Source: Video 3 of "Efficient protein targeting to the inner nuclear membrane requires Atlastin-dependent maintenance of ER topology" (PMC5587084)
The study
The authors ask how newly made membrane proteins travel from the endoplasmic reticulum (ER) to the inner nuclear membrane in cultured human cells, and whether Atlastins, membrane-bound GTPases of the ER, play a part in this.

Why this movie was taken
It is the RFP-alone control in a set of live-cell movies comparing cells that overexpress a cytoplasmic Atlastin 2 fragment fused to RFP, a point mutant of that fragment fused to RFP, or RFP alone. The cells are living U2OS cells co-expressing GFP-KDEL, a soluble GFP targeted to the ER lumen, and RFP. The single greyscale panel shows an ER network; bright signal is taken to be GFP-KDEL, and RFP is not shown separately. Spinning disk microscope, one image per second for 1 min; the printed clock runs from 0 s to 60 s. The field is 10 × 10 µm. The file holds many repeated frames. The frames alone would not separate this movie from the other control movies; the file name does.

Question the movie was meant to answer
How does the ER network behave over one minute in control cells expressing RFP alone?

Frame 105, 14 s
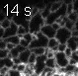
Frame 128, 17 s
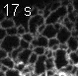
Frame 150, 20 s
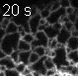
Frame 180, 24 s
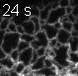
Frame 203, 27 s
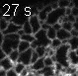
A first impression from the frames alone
A many-armed junction hub stays within about a micron for 45 s while its arms are exchanged. Seen: a bright node sits at this site at 14–18 s. A junction or cluster is there again at 20–30 s and 40–51 s, a compact star of long straight tubules at 53 s, and a looser hub at 58–60 s. The meshes around it change completely. The notes describe episodes at the hub but not its persistence. From other work, most ER junctions are three-way and slide under tension, so a repeatedly reforming multi-way node is unexpected. Inference: the site may be pinned by a microtubule crossing, an organelle, or an ER–plasma membrane contact, so turnover would occur around fixed points.

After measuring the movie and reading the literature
One ER junction holds still amid remodelling
In a control cell whose endoplasmic reticulum network rearranges within seconds, one bright junction stays within about 0.7 micrometres for at least 46 seconds, but such long-lived junctions occur in all five of the paper's live-cell movies and in a simulated network with no anchors, so no fixed anchor need be supposed.

The test that matters most for the first reader's interpretation came out against needing an anchor. A simulated ER network driven only by tension and new tubules, with no pinned points, was rendered as images and tracked with the same code. Between 2.0% and 47% of its nodes stayed within 6 px for 46 s, depending on settings; the three remodelling cells give 1.8%, 6.0% and 8.4%. Stationary junctions are therefore expected without tethers. The model is uncalibrated and changes less from frame to frame than the main movie, so it shows that pins are unnecessary, not that they are absent. Only lumenal GFP is imaged, so a tether cannot be tested here.

The observation itself is real in part. One node, 1 of 36 present at 14 s, can be linked in 45 of 47 seconds to 60 s and never lies more than 0.69 µm from its start. Drift and repeated frames do not explain it. Unrelated junctions passing through do not either: scrambled movies gave 0 of 720 false persistent nodes and a strong node is there in 98% of frames, although a looser occupancy test placed the site at only the 86th percentile.

The description as a many-armed hub exchanging arms for 45 s is too strong. From 14 to 34 s it is an ordinary three- or four-way junction with largely kept arms. From 35 s the arm pattern is lost within 5-10 s, through a bright patch and then a 4-6 armed star. It looks continuous rather than reforming.

It is not special to this cell. Such nodes occur in 4 of 4 other movies, and are commonest, about 36% of starts, in the two nearly frozen networks, which show that the tracker works. Among 15 persistent sites in the remodelling movies, 3 show both quiet and exchanging windows; 0 of 15 do in the frozen ones. Pin-free simulated sites do so too. Other tracks surviving 40 s also move only about half a micrometre.

Best reading: the long-lived tail of an ordinary junction population, with a small patch forming on it; tethering remains possible. The source paper counts polygons and attachments and plots nothing on junction persistence in the passages and figures checked. Persistent ER points are known in plants, and pinning has been modelled for mammalian ER. What is left as new is a count and one example, of low interest.

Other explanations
1. Tether to microtubule, endosome/lysosome, mitochondrion or plasma membrane: compatible, not required and not testable here, since only lumenal GFP is shown. About 30% in total, none preferred. For: position kept through arm exchange after 35 s, as pinning would give. Against: a pin-free network gives as many or more stationary nodes, and this cell has the fewest (1.8%) of the three remodelling cells.
2. Unrelated junctions crossing the site by chance: rejected, about 3%.
3. Small sheet or dense tubular patch below resolution: very likely contributes at 38-50 s (bright fraction 0.61-0.82 at sampled times against 0.33-0.41 at 22-34 s). Compatible with the best explanation or with rival 1. A patch-like site is also visible in Video 5.
4. Out-of-plane overlap at a thick spot: cannot be excluded in single-plane data, about 7%.
5. Drift, repeated frames or saturation: rejected.

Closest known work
Nearest: PMC4033215 (opened at keyword passages): persistency mapping of plant ER, with static tubules, cisternae and punctae in a remodelling network, suggested as plasma-membrane anchors. Same phenomenon and similar analysis. Differs: plant cells, actin-myosin driven, arms not counted.
PMC11494354 (opened): active liquid network model of mammalian ER; cites minute-long persistent points in plants and simulates reversible pinning. Basis of my pin-free test. Differs: no individual junction followed in the passages read.
PMC5021524 (opened at keyword passages): junctions as small triangular sheets, Lunapark and junction stability; no tracked hub.
PMC8355327 (keyword passages) and PMC12727531 (keyword passages): junction coordination number, and Lunapark at ER-lysosome contacts; neither passage set describes a fixed hub.
Left as new: only a count of long-lived junctions in these U2OS movies and one example whose arms turn over after 35 s. Searches gave no mammalian paper on a fixed hub exchanging its arms.

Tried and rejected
Skeleton junction counts marked the printed clock and dense edge and were not used. Phase correlation failed and was replaced by cross-correlation. Arm count about the brightest pixel jumped between neighbours and was replaced by arms about the tracked node. The 5-px occupancy test was too loose (86th percentile). My first reading, that a physical tether was about as likely as not, was lowered after the pin-free simulation. That simulation was not calibrated to U2OS and covers four settings, four runs each.

